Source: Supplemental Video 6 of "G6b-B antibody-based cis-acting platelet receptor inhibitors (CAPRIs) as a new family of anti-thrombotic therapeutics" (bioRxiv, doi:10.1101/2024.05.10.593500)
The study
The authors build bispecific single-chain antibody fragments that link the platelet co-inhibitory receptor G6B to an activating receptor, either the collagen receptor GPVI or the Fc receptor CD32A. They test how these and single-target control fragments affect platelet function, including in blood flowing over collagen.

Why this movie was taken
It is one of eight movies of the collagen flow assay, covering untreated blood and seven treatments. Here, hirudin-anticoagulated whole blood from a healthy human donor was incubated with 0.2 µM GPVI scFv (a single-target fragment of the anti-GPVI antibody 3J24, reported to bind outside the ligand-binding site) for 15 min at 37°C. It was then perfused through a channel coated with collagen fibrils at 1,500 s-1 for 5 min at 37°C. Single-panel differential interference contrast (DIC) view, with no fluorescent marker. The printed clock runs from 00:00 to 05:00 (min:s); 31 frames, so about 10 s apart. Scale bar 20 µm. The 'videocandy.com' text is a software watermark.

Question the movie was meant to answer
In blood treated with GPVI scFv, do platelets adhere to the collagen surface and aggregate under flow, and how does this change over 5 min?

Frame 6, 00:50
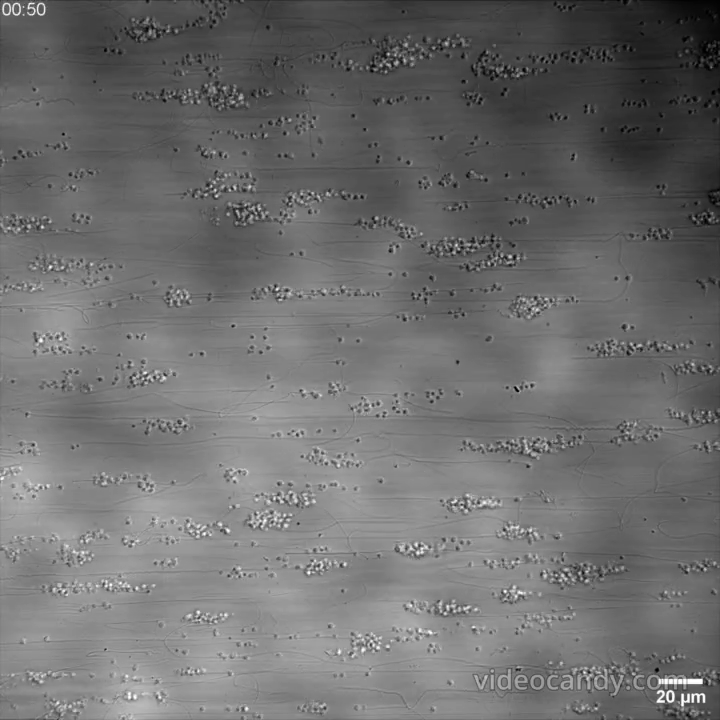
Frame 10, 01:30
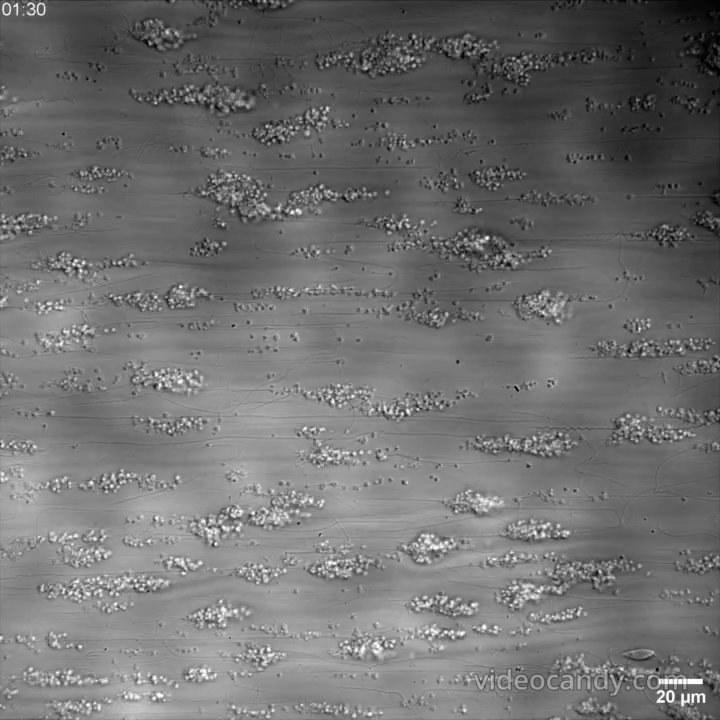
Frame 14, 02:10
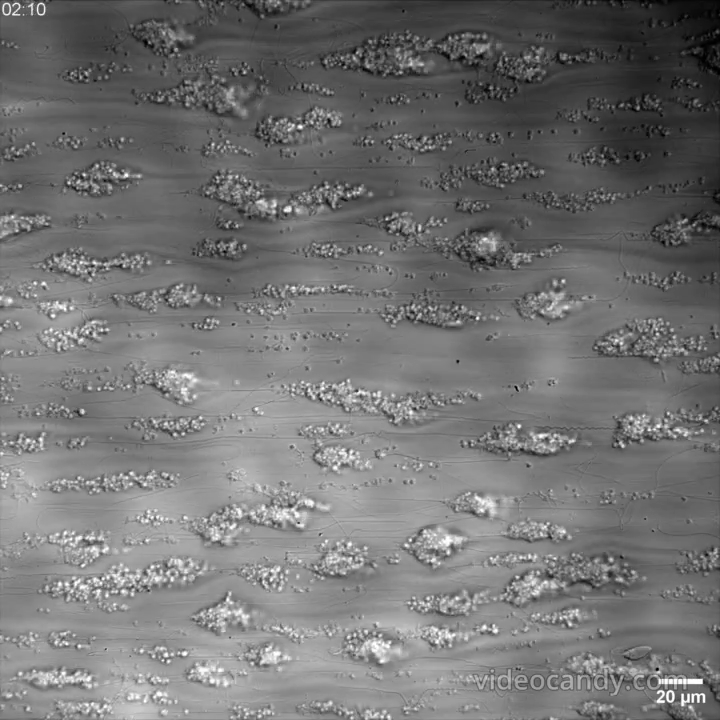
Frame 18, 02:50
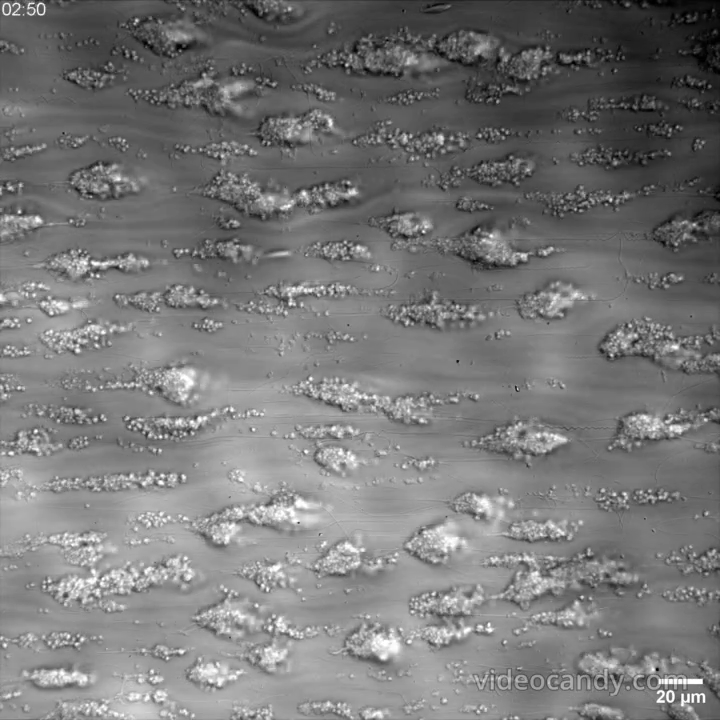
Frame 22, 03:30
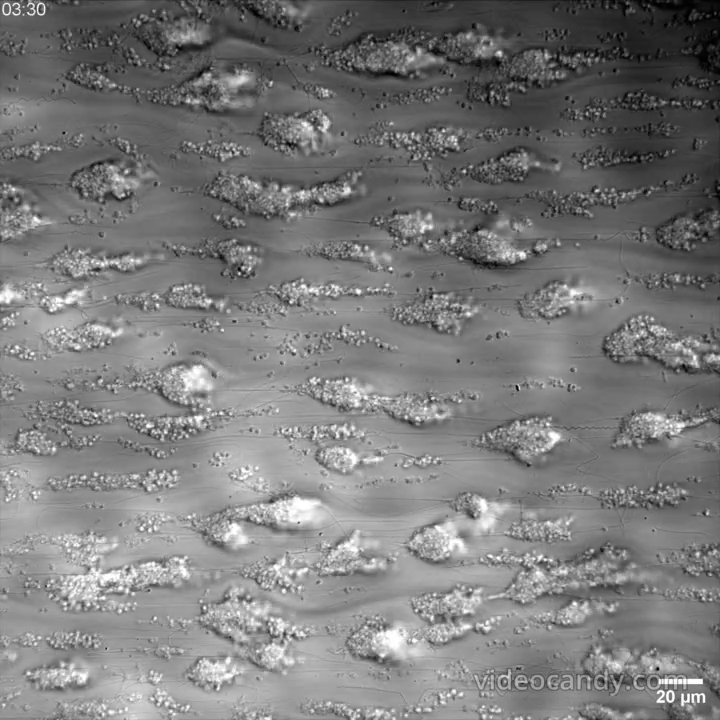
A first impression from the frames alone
A stalled platelet group fades for over a minute, then starts capturing again. Seen: a group of several rounded platelets forms by about 00:40, fades in place from about 01:20 without growing, then from about 03:00 carries bright rounded cells again and becomes a small cluster that lasts to the end. Over the same period, nearby aggregates grow greatly. Inference: the first platelets may have spread flat and stopped recruiting, and the patch later became adhesive again, through deposited von Willebrand factor or fibrinogen, through agonists from the neighbouring aggregate, or through flow redirected by it. This would mean an apparently inactive site is dormant rather than lost. Focus drift explains some of the fading, but the new bright cells appear while other faint rows nearby stay faint.

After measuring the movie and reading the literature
Stalled platelet group later catches new platelets
One small group of platelets on collagen dimmed as if flattening, stopped growing for about 90 seconds, then caught new platelets mostly at one edge; dimming was common (82 of 130 groups), but convincing isolated recapture was rare and its cause is untested.

What cannot be tested here comes first: no label, no reflection contrast and no measure of flow or surface proteins, so neither spreading nor reactivation is proved. There is also no bare-fibre control.

The event itself is real at this one site. About eight to ten round platelets sit above the large aggregate by 00:40. They dim in place from about 01:10-01:20, show fine projections, and gain no clear cells until 02:50. New round cells then arrive over 20-30 s and build a cluster that lasts to the end. Core contrast falls to 0.61 of its early value and returns above 1.

Focus alone does not explain it: individual cells arrive, and 21 groups that also dimmed stay dim. But it may contribute. One fixed speck sharpens between frames 8 and 9, when the field dims in a step, and another weakens at frames 17-18 and then strengthens.

The first cells did not all leave; the left-hand members stay visible. Most new mass, however, lies at the right edge and beyond. Bright pixels in the old footprint rise only from 21 to 39 while the bright centre shifts about 7 px. 'The patch became adhesive again' is therefore only partly supported.

The dimming is ordinary: 82 of 130 early groups here, and 28/59 to 44/50 in the five other movies opened. Flattening in place is described for platelets on collagen IV.

Recapture is rarer and less certain. Here 26 of 74 faded patches caught new material against 10.7 expected on bare surface at matched distance. The excess appears in three of five other movies, and two show none (23 of 128 against 28.3; 5 of 30 against 7.0). Bare surface may lack collagen, and many automatic recoveries are neighbours growing over the patch. By eye, about two of eight isolated candidates here look similar. A wider change in the field is also possible: new coverage is lowest at frames 15-17 and then irregularly higher, the neighbour's footprint was nearly flat during the stall, and another cluster starts upstream at frame 20.

The preprint shows end-point coverage and volume only. Reversible integrin activation and reuse of previously activated platelets are known ideas. What is left is one well-followed example, with random capture beside collagen still a strong rival.

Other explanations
These overlap and need not sum to 1.

1. Focus or display change as the whole account: about 3%; as a contributor to the frame 9 step, about 40%. Against the whole account: individual new cells appear, and non-recovering groups stay dim. For a contribution: the two speck changes at frames 8-9 and 17-21.

2. First cells left and later cells bound elsewhere: about 7% as a full account. Against: left-hand cells remain visible throughout. Partly right: most new mass lies at and beyond the right edge.

3. No reactivation, only random capture on or beside collagen while the field slows and picks up: about 40%. For: new coverage per 1000 free pixels falls from 39 (frames 5-6) to 13-14 (frames 15-17), then is 19 at frame 18 and 20-21 at frames 20-22. Against a smooth pick-up: it is also 13 at frames 19 and 23. A second cluster forms upstream at frame 20 around a faint cell and a collagen loop. Recovery times cluster at frames 17-22, partly because of the search window.

4. Flow or agonist from the neighbouring aggregate: about 15%. Against: its footprint was nearly flat before recapture. Untested.

5. Deposited von Willebrand factor or fibrinogen: about 10%. Untested; no marker.

6. An effect specific to GPVI scFv: about 5%. Against: fading is in 5 of 5 other movies and excess recapture in 3 of 5, including untreated blood.

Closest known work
PMC11193594 (opened, passages) is nearest: GPVI-induced αIIbβ3 activation is reversible and added ADP agonist prolongs it; it cites De Simone 2023 (not opened) for reactivation of previously activated platelets in thrombus formation. Same: an inactive platelet may recruit again. Different: no tracked adherent patch under flow in the passages read. PMC7281675 (opened, passages): platelets on collagen IV extend filopodia, then flatten, starting after about 2-3 min. Same: flattening in place. Different: no later recruitment in those passages; the dimming here starts sooner, within about 40 s. PMC9804350 (opened, passages): anti-GPVI nanobody and thrombus formation under flow; no tracked sites in the passages read. PMC9604507 (not opened): review of reversible αIIbβ3 activation. Left as new: one tracked site that stalls and then gains cells, without a tested cause.

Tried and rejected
A check (speck search) returned nothing; replaced by a check. Automatic fade-and-recover classification (43 of 82 faded groups here) overcounts: strips show aggregate encroachment, glare and cells moving into the mask. The isolated-patch test gave 9 of 74 candidates here; of eight viewed, about two (668,184 and 635,236) look like new cells on a faded row, and one (290,254) is a streak-like object. Nine of ten literature searches were used; none returned a tracked stalled site that recruited again, but the search covers only titles and abstracts of open papers. Earlier statements corrected on review: the search count, and the timing of the low in new coverage (frames 15-17).

